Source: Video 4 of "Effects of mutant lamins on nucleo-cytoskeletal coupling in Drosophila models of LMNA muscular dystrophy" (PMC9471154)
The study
The authors express wild-type or mutant Lamin C (the only fly A-type lamin) in Drosophila larval body wall muscles and use a fine glass needle to test the mechanics of the muscle nuclei.

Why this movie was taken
It is one genotype in a series. The third-instar larva expresses LamC R564P (human lamin A/C R527P, in the tail domain, linked to Emery-Dreifuss muscular dystrophy) in its muscles through the C57 Gal4 driver. The opened muscle fillet lies in buffer with Hoechst 33342, a fluorescent DNA dye that shows nuclei (greyscale, single panel). A microharpoon about 1 µm wide at the tip is inserted about 10-15 µm from the edge of a nucleus and pulled 30 µm away from it along the fibre's long axis, at 2 µm/s. Stated interval 5 s; 13 frames; 32× magnification; no clock or scale bar.

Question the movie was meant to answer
What happens, if anything, to the position and shape of the nuclei when the nearby cytoskeleton is pulled?

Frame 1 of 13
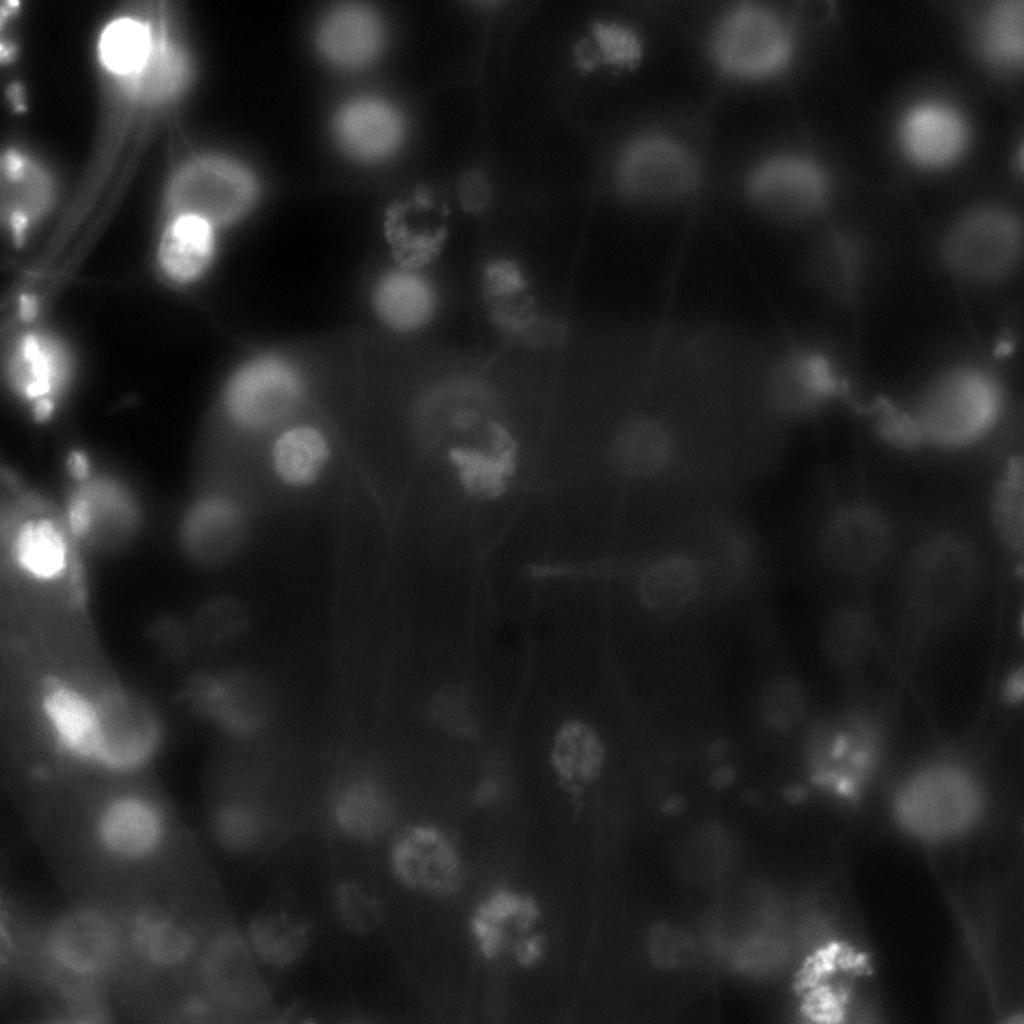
A larval body wall muscle is one giant syncytial fibre, with many polyploid nuclei lying near its surface in a shared network of myofibrils, microtubules and actin. In fly muscle, LINC complexes (SUN and KASH proteins) span the nuclear envelope and join this network to the lamina, where Lamin C helps the nucleus resist deformation and anchors the LINC complexes. A local pull should therefore travel through the cytoskeleton to the envelope, and how far a nucleus moves or stretches reports both coupling and stiffness. R564P alters Lamin C's tail, an Ig-like domain that binds envelope partners. In earlier work most of this mutant protein stayed in the cytoplasm, yet the nuclei were still spherical (PMC10136830), so the lamina could be weaker without looking so.

Before any visible displacement, the Hoechst-stained nuclei differ greatly. Some are round and evenly filled, while several have patchy, clumped DNA, and one in the central fibre is notched and irregular. Dark gaps in a nucleus could be the nucleolus, which excludes the dye, and the smooth blurred discs are mostly nuclei out of the focal plane. The irregular shapes are not typical of what is reported for R564P, so dissection damage, overlapping cell types or variation between fibres are at least as likely as a lamin effect. The faint tapered streak near the notched nucleus is probably the needle. This frame is the resting reference; it says nothing yet about force transmission.

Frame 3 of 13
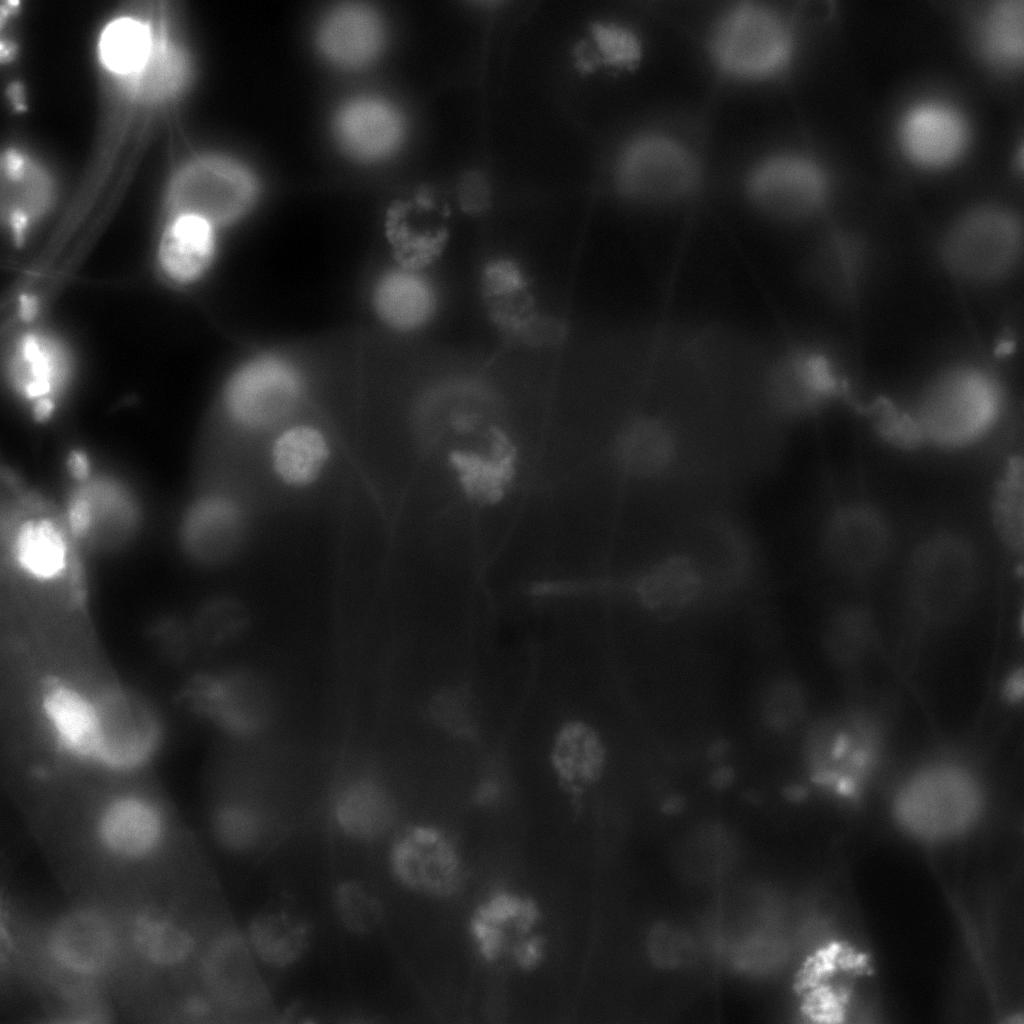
The cytoskeleton is beginning to take up the pull, and its movement is mostly confined to the fibre close to the needle. The streak holds still through frame 2, then shifts about 3.5 µm along the fibre away from the notched nucleus, which supports the earlier guess that it is the needle. A thin branch beside the tip, probably a terminal trachea attached to the muscle, is dragged the same way.

The notched nucleus already follows by about 1 µm, a little over a quarter of the needle's movement. Its near edge, its notch and the small DNA lobe all shift by nearly the same amount, so it is being carried and not yet measurably stretched. Force therefore crosses the gap of roughly 15 µm within this first step, through the filaments between needle and nucleus. The faint nucleus beside the needle shaft barely moves, so it may lie at another depth. With the pull incomplete, weak coupling cannot be distinguished from slack still being taken up.

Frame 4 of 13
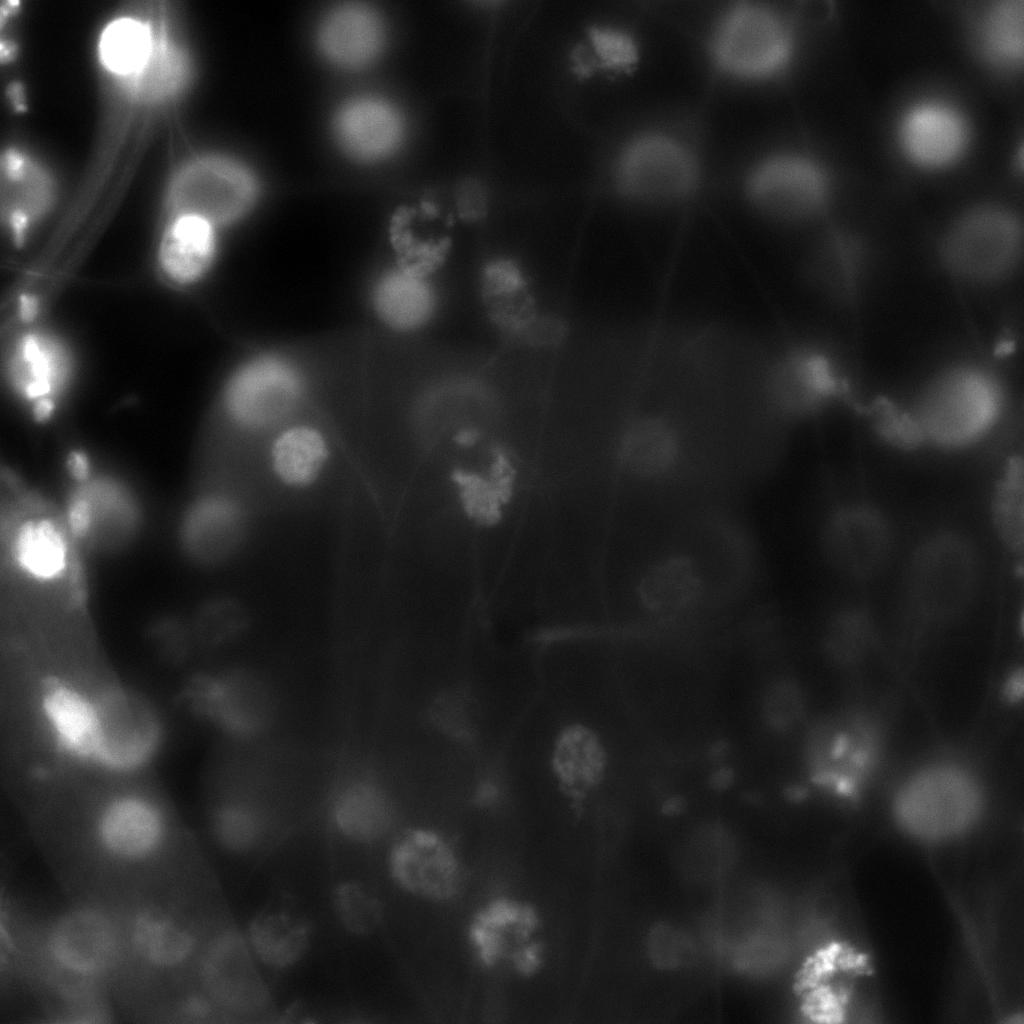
The pull now carries the notched nucleus clearly, so cytoskeletal force is arriving at its surroundings and probably its envelope. As the needle advances about 10 µm, this nucleus moves the same way by roughly 40% of that distance. Its notch and the small DNA lobe beyond it move too, but the lobe lags the near edge, so the nucleus begins to lengthen along the fibre as it travels. It also comes into sharper focus, so part of the shape change could be tilt or a shift in depth.

Strain spreads along the fibre and fades with distance. The clumped nucleus farther behind the needle shifts about a third as much as the notched one, and nuclei ahead of the needle slip forward by about 1 µm, probably as the myofibrils are pushed. The smooth round nucleus beside that clumped one stays put, as does the faint one by the shaft, so both likely belong to another layer.

Some coupling therefore persists with R564P, but bulk drag of the fibre could carry nuclei without intact LINC complexes.

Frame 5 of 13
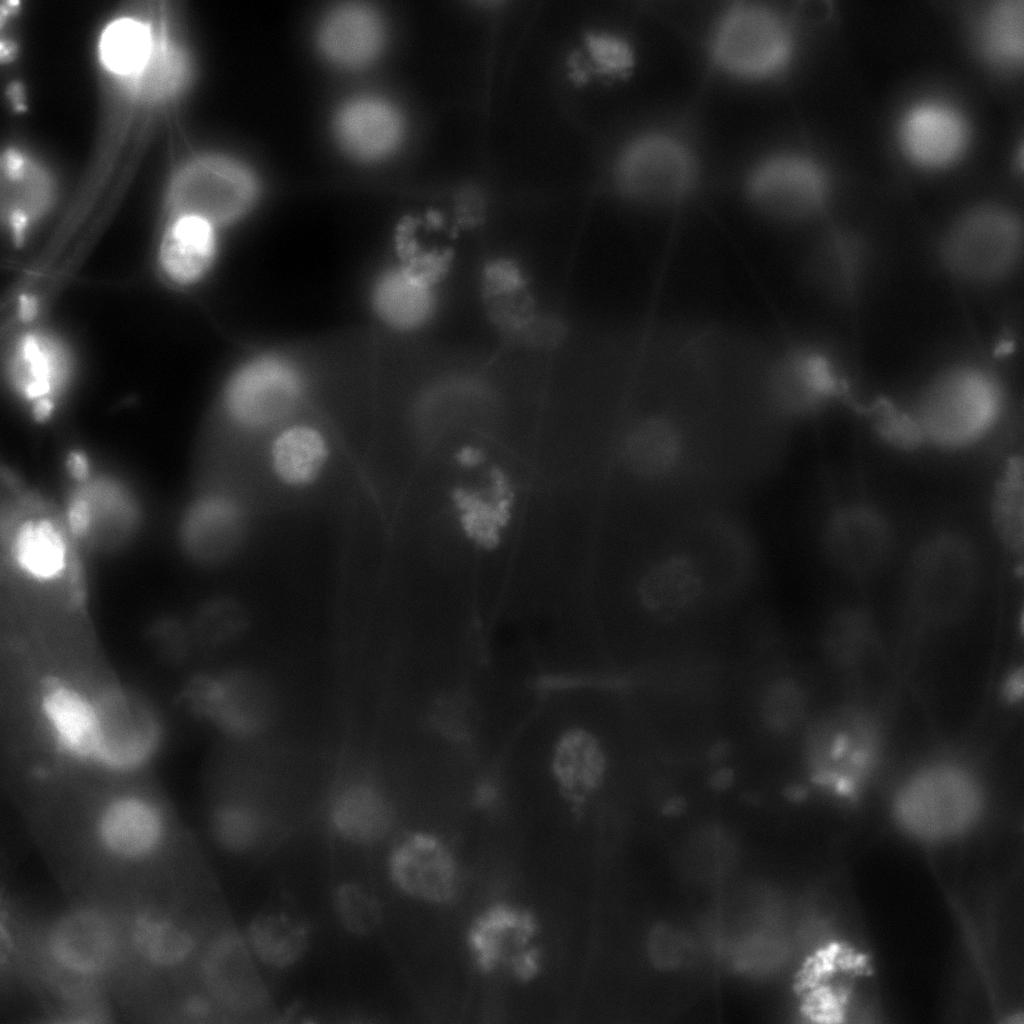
The pull stretches the notched nucleus further as well as carrying it along, so tension probably reaches its envelope unevenly. Its near edge follows the needle by nearly half the needle's latest step of about 10 µm, and its notch rim keeps pace, while the small DNA lobe lags. Compared with rest, the nucleus including its lobe is now longer along the fibre and narrower across it, each by roughly 15%. Most of the lengthening is a wider gap between lobe and main DNA mass. LINC complexes pulling on a soft lamina could do this, but so could a nucleus embedded in myofibrils that are themselves stretching, and its sharper focus may exaggerate the narrowing.

The needle is still outrunning this nucleus, so the cytoskeleton between them is extending, tearing or slipping; the DNA dye does not show which.

Strain is spreading farther back. The clumped nucleus again moves a little under half as far as the notched one, and a more distant patchy nucleus creeps the same way by about 1 µm. Nuclei ahead of the needle advance about as little, and the faint one by the shaft stays put.

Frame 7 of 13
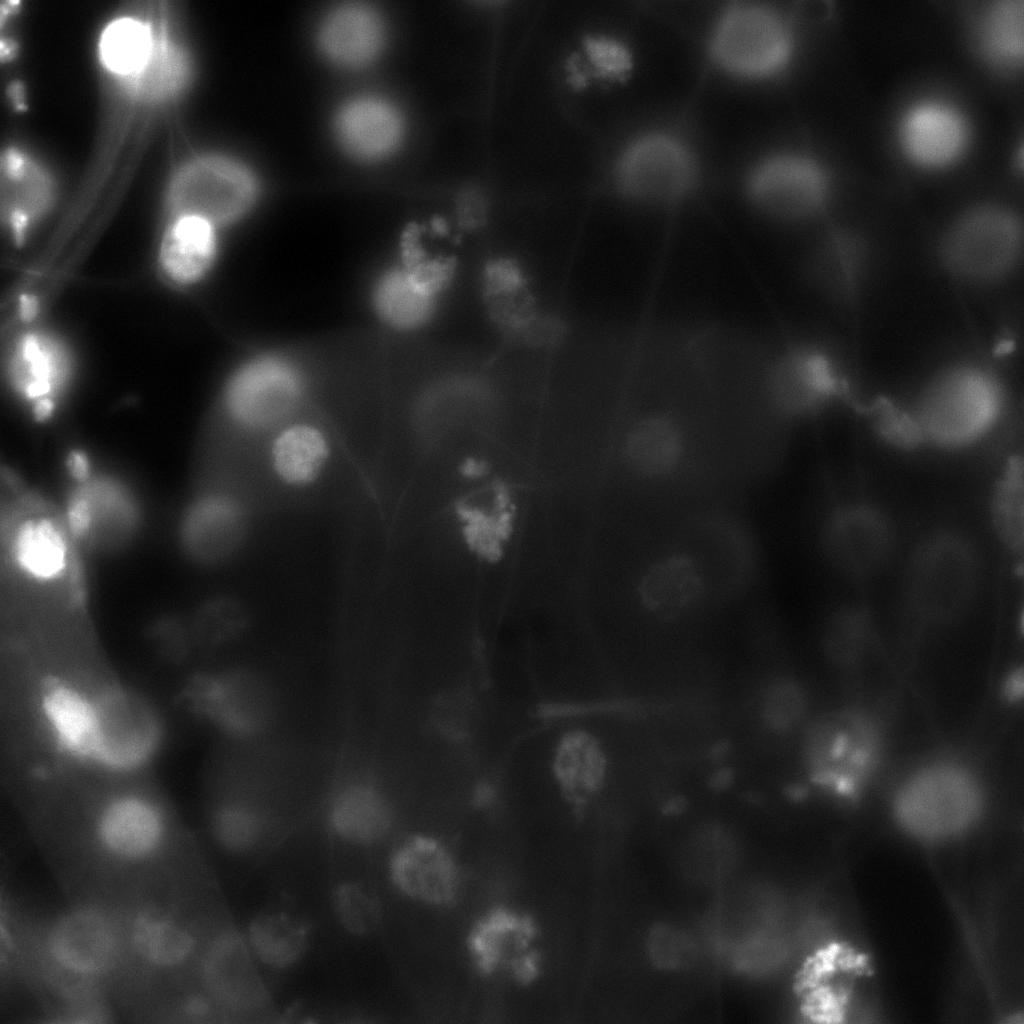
The pull has ended and the fibre is holding its new strain. The needle advances once more and then stays still, about the time expected for 30 µm at 2 µm/s. The notched nucleus follows that last step by about half and stops with the needle, roughly 13 µm from where it began. Over the next 5 s neither it nor the needle moves visibly, so the network shows no quick recoil or slow creep.

This step adds almost no length: the near edge and the detached-looking DNA lobe move nearly equally. The nucleus now mainly travels with its surroundings, so its chromatin and remaining lamina probably resist further lengthening, or the fibre carries it as a unit. A thin faint strand now bridges its notch; it could be stretched chromatin or a fine tracheal branch passing over.

The clumped nucleus again moves about half as far, and the distant patchy one slightly. The oval nucleus just ahead hardly moves as the needle nears it, while the thin branch there bows sideways under the needle. Pushing therefore seems to bend slender strands more than it displaces this nucleus, whereas the filaments behind the needle pull.

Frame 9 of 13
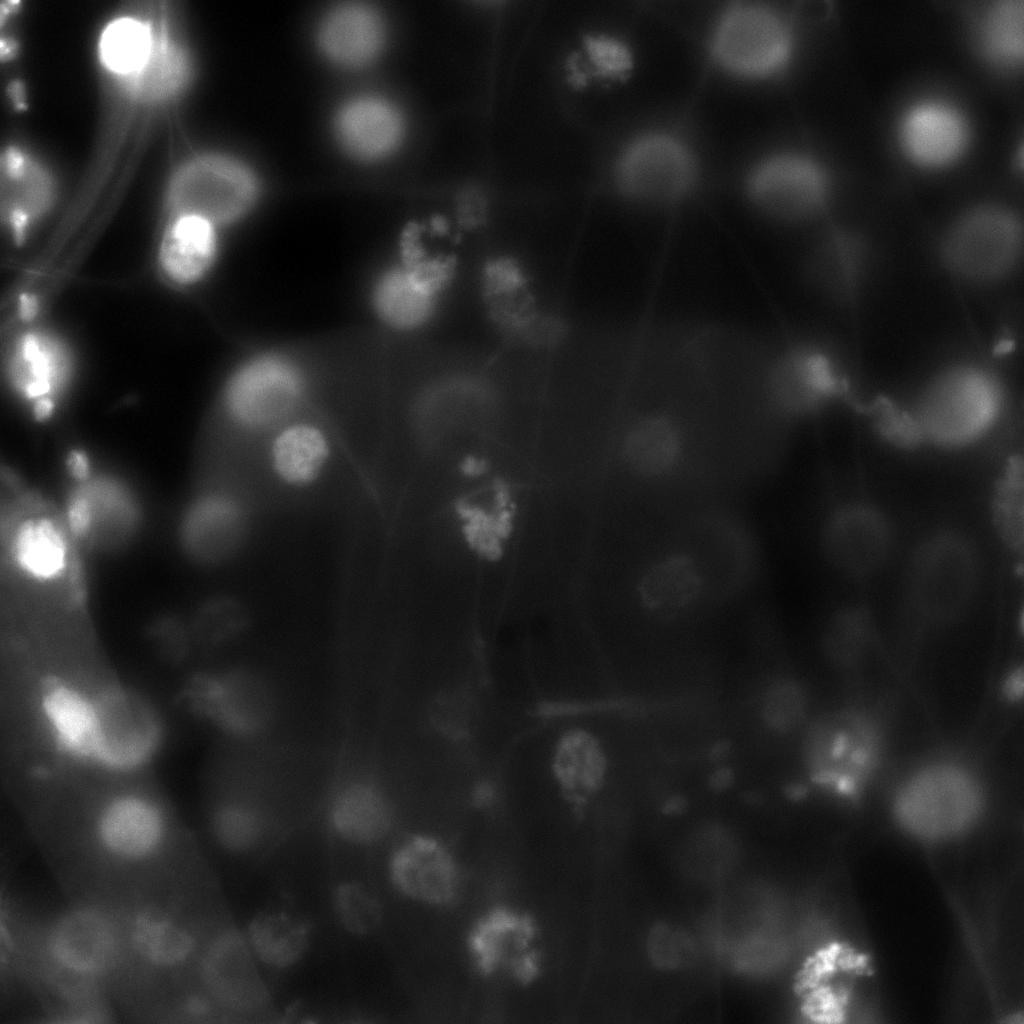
The strained fibre keeps its new shape for another 10 s, with no clear movement of nuclei while the needle is held. The notched nucleus neither slides back nor continues toward the needle. Its lengthened shape and separate-looking DNA lobe are unchanged, and any shift is near the limit of detection. The clumped nucleus behind it and the oval one ahead also hold their positions, and the thin branch ahead of the needle stays bowed.

This argues against the link between needle and nucleus failing during the hold, because a sudden failure should let an elastically stretched fibre spring back. It could still be under tension through myofibrils and LINC complexes, or the network may have deformed permanently and have little tension left. Stress could also be relaxing unseen, since the needle fixes displacement and not force. Frame 7's absence of recoil is therefore weak evidence about elasticity: only releasing the needle would separate stored tension from permanent damage.

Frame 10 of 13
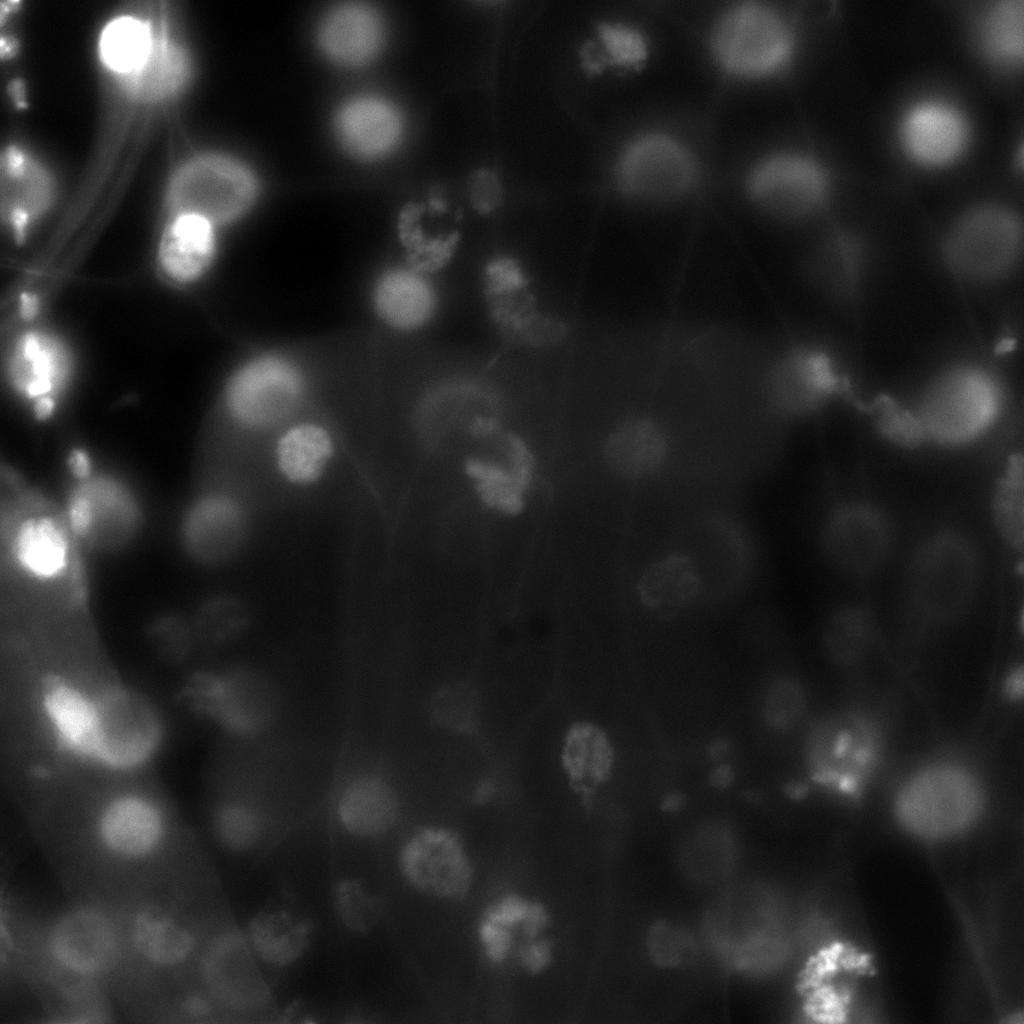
The needle has let go, and the fibre springs back, showing that the held cytoskeleton still stored elastic tension. The needle's streak is gone, and the notched nucleus has jumped back about 10 µm, undoing roughly three quarters of its displacement. The clumped nucleus behind it recoils a little under half as far, echoing the gradient seen during the pull, while smooth nuclei in other layers stay put. This weakens frame 9's suggestion that little tension remained.

Nuclei ahead of the needle also fall back about 2 µm, losing most of their small advance. Nuclei ahead and behind, including the notched one, shift roughly 2-4 µm sideways toward the side the needle shaft came from. That shared shift probably comes from the needle dragging the fibre as it was withdrawn, and not from each nucleus slipping in its own surroundings.

The notched nucleus is shorter and broader again, consistent with chromatin and lamina relaxing once unloaded, but it has blurred and its DNA lobe has dimmed, so tilt or defocus could explain part of this. Its notch persists. The thin branch ahead has largely straightened. Recoil shows elastic coupling to the surroundings, but cannot separate LINC attachment from passive carriage in myofibrils.

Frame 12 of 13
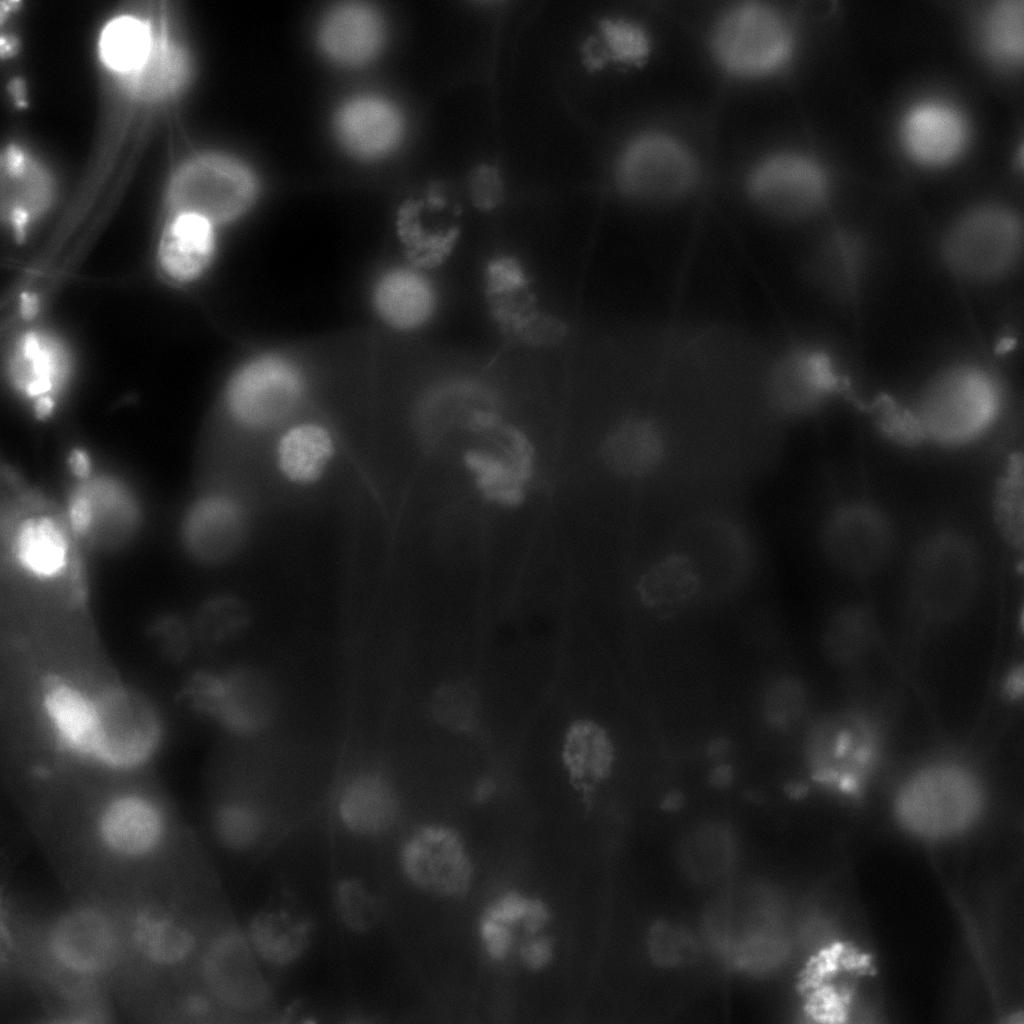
The released fibre is still recovering, now by slow creep, so it behaves as a viscoelastic material. After the fast recoil, the notched nucleus slides nearly 2 µm farther away from the former pull, moving less in the second 5 s than in the first. The clumped nucleus behind it creeps the same way by roughly half as much, while the smooth nucleus beside that one stays still, so this is not stage drift. Probably myofibrils and other filaments are settling against internal friction, with the nuclei carried along. Nuclei ahead of the former needle position creep back too, by about half a micrometre, so the whole fibre is relaxing and not only the part that was pulled.

The notched nucleus also changes in appearance: faint DNA strands now cross the notch toward the small lobe. The lobe is therefore probably part of this nucleus and not a separate fragment, and chromatin may be relaxing, although tilt or refocusing could reveal the same strands. Gradual recovery shows time-dependent mechanics, but cannot assign them to R564P.

